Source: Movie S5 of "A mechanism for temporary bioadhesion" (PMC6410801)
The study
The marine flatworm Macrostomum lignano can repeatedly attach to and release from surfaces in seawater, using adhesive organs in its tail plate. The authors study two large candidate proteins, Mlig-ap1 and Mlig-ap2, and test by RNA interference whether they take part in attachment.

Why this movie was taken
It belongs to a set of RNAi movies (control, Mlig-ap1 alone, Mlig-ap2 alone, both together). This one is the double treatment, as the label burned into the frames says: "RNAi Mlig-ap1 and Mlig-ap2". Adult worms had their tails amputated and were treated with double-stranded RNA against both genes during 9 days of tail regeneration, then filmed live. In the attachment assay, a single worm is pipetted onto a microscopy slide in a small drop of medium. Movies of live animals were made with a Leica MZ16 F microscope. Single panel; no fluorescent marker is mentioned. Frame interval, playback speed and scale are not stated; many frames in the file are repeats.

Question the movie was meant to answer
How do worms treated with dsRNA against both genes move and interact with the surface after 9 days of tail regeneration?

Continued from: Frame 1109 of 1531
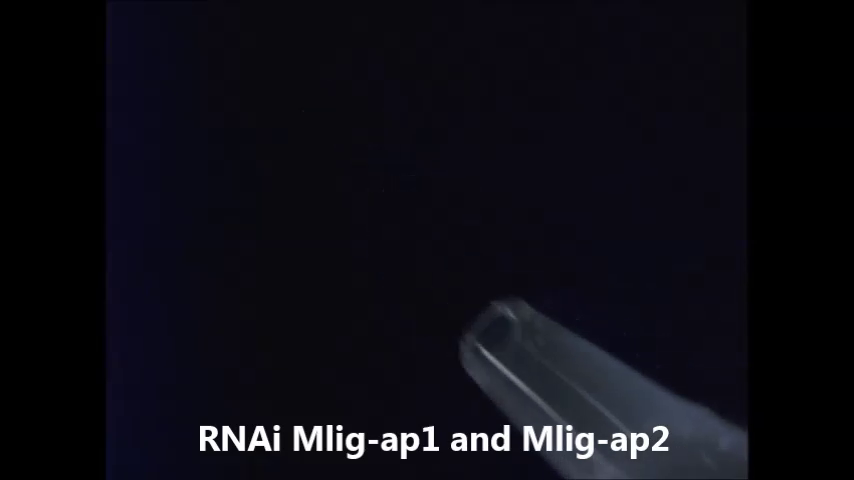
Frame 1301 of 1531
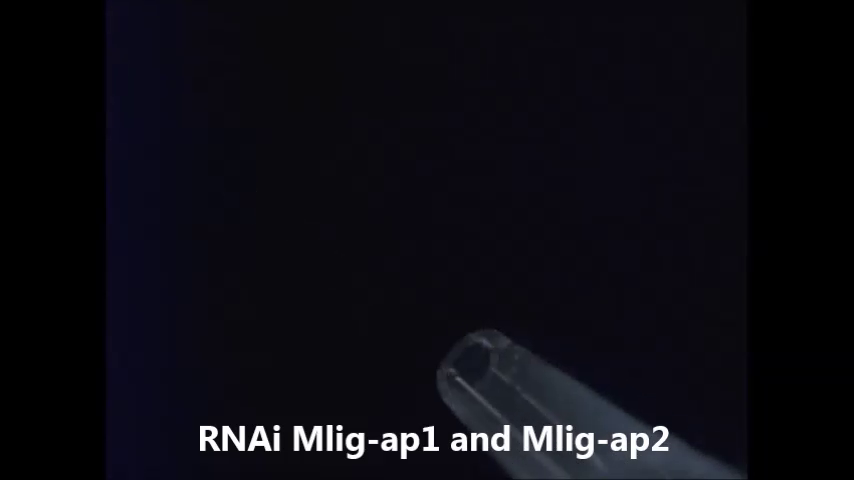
The worm stays out of view for this whole interval, so its gliding, bending and grip cannot be read. The pipette draws back, hovers almost still, retreats further and then advances again, and neither the ground it uncovers nor the visible narrow part of the tip holds a recognisable worm. The regenerated tail therefore did not keep the animal where it was last seen.

The worm is probably held farther back in the pipette. Each earlier hovering pause after a loss ended with the worm thrown out, and no such flash is seen here. Suction without resistance is compatible with weak adhesion after loss of Ap1 and Ap2. The long absence is not itself a further failure to hold, because no tail is seen on glass or exposed to flow here.

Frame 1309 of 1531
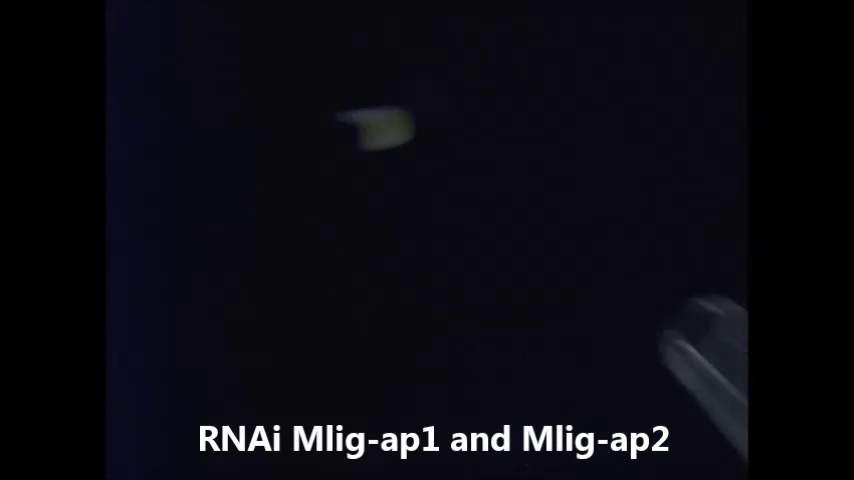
The worm reappears abruptly, probably expelled from the pipette, so it was most likely drawn in at the fourth loss. It is absent while the tip moves toward the edge of the field, then appears several body lengths away, roughly in line with the opening. A common shift of the whole field seems unlikely, because moving the worm back by the distance the tip travelled would have left it visible just before. Fast entry from outside the field cannot be excluded.

The worm is short and bent, with a pale, narrow end projecting beyond its pigmented gut. Body-wall muscle is probably holding it contracted after handling, though blur from motion or focus makes head and tail hard to assign.

If it was inside, it came out without visibly holding on to the plastic, as expected if its adhesive glands lack Ap1 and Ap2. Tail contact with the wall was never seen, so this supports failed adhesion only weakly.

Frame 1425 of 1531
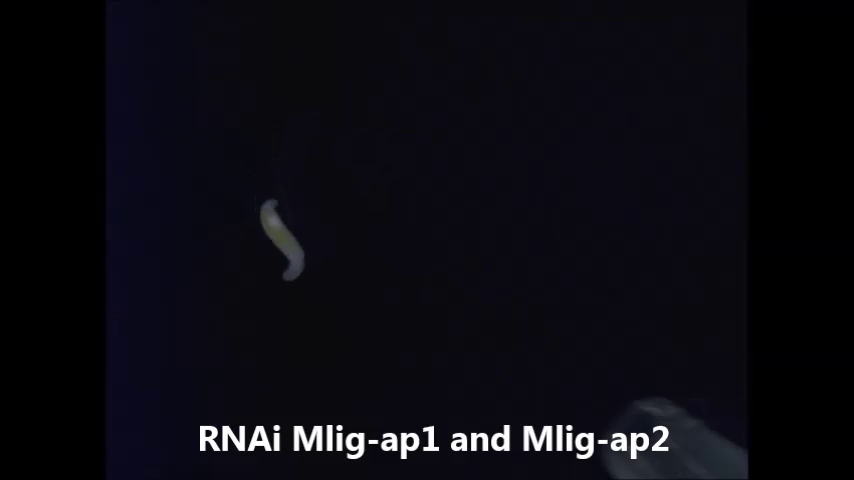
The worm recovers from handling and glides away head first, so its regenerated tail again fails to act as a lasting anchor. It first disappears along with the pipette, through residual flow or a stage shift, then returns short and thick and lengthens into a straight body as its longitudinal muscles probably relax.

The pale head end now leads, and the hooked end behind the gut is clearly the tail. The head turns to one side, and the bend stays roughly in place as the gut and then the tail reach it. This follow-the-leader order suggests true gliding, probably ciliary, more than a stage shift.

The tail advances by about a body length in total while it hooks, so hooking alone does not mean grip. This rapid recovery argues against handling injury as the cause of failed adhesion and fits loss of Ap1 and Ap2, although unattached gliding is also normal. Finally the head bends back, making an S, as the pipette returns several body lengths away; grip is not yet retested.

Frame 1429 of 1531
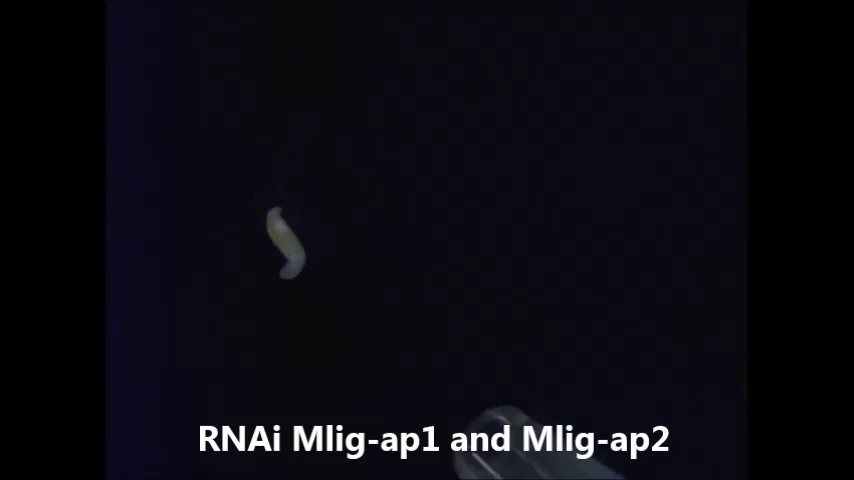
The worm draws its tail forward while its head bends more tightly, so the tail is not fixed to the slide at this moment. The hooked tail end moves headward by roughly a tenth of a body length, while the pale head stays nearly in place and curls farther toward the side it was already turning. If the tail were anchored, shortening would pull the head back toward it; here the tail moves toward the head. Longitudinal muscle contraction, stronger along one flank in front, probably combines with ciliary gliding into the bend.

Faint strands beside the tail seem to hold their place, which argues against a stage shift if they lie on the slide. The movement fits absent grip after loss of Ap1 and Ap2, but is small and also normal in an unattached worm. The pipette advances quickly to about three body lengths away without displacing the animal, so resistance to flow is not yet retested.

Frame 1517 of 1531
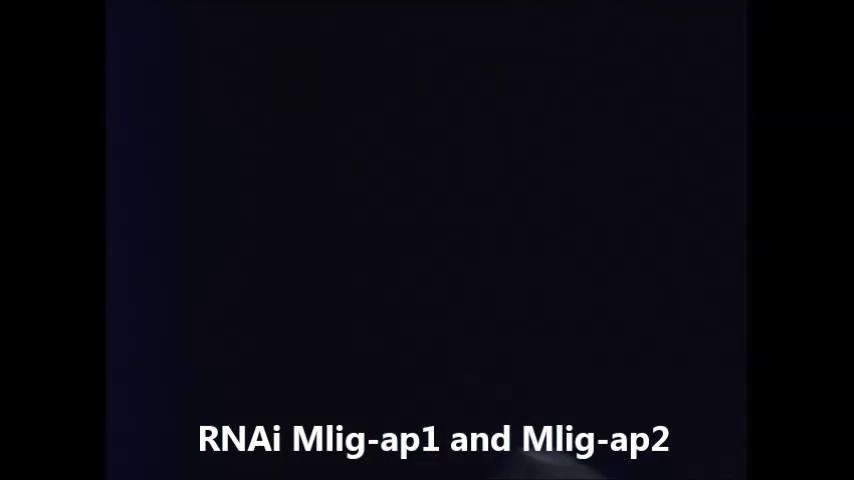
The worm is lost from beside the pipette for a fifth time, so its regenerated tail again gives no lasting hold. Until then it behaves normally: the head curls to one side, the body shortens and then straightens, and the head curls back the same way, so flank muscles are probably contracting and relaxing in turn. The hooked tail follows, advancing about a body length in total. It barely shifts, by about a tenth of a body length, as the body straightens and the head moves out, which could be a brief grip, but it soon moves on.

The worm is in an open C about a body length or less from the stationary tip, and in the next view it is gone, too abruptly for gliding. The pipette then withdraws, and no worm lies on the uncovered ground. The passage is not caught, but the same sequence ended inside the pipette before, so suction is the likely cause. Repeated uptake of an active worm fits failed adhesion without Ap1 and Ap2. In the companion control movie a worm stays on the slide even while the tip is brought right over it, which supports the contrast, although the two flows cannot be compared.

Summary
*Macrostomum lignano* glides on cilia, steers by bending its body-wall muscles and normally anchors with tail adhesive organs. In the study's model, Ap2 binds the surface and Ap1 links Ap2 to the anchor cell, so losing either should break the bond. Here the regenerated tail gives no visible lasting hold. From frames 1 to 577 the worm glides head first, folds and turns, with its tail following; once (about 250–290) the tail pauses while the head unrolls, so a brief grip cannot be excluded. A pipette then repeatedly takes the worm up and throws it out. It is lost from in front of the opening five times (after about 658, 748, 892, 1081 and 1495). Suction is witnessed at 895, as the worm streaks into the tip, and leaves a smear in the bore at 751. It is expelled at 706, at 826–829, at 991 and probably at 1309. Between losses the worm stays active: it bends into an S (733), circles in a tight curl (1037–1057) and glides straight again (1309–1425). Paralysis is therefore an unlikely cause.

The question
Largely answered for behaviour, partly for cause. After double RNAi and tail regeneration, the worm moves actively and steers well, but its tail does not visibly anchor it. Frames 61–347 show free gliding, judged against a fibre probably stuck to the slide. Five losses to the pipette show that it does not resist handling flow, while active movement before them and recovery by 1425 argue against injury. In the companion movies, a control worm stays in place with the tip beside or over it, whereas an Mlig-ap1 worm is also taken up and expelled. This supports attributing the defect to the knockdown. Other work reports that loss of either protein abolishes adhesion and that losing both leaves no adhesive vesicles (PMC8621496). The limits are that tail contact with the glass, flow strength and knockdown level are not visible, and each movie seems to show one worm.

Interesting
1. The tail keeps hooking and straightening while it advances (frames 193–577 and 1309–1517), and it pauses at about 250–290 and 1459–1477. The worm may still perform an attachment movement without glue, as worms lacking an anchor-cell filament protein do (PMC4016567), or hooking may be ordinary posture. I am confident of the hooking and the pauses but not their purpose. Side-view filming of the tail plate at the glass, compared with controls, would test this.

2. After expulsion, the worm curls into a ring and circles head first through more than a full turn (1027–1081). This could be an escape or protective response, or turning that becomes possible when the tail is unanchored. The circling is clear and its cause is a guess. Repeating measured jets on control and RNAi worms, with the curls scored, would separate these.

3. The worm is shortest just before the uptake at 895 and during the expulsions at 829–835 and 991. Mechanosensory input may trigger longitudinal muscle contraction that survives the knockdown. I am moderately sure of the postures, less of the trigger, since foreshortening and blur contribute. Length could be tracked at high speed during calibrated flow and still-pipette approaches.

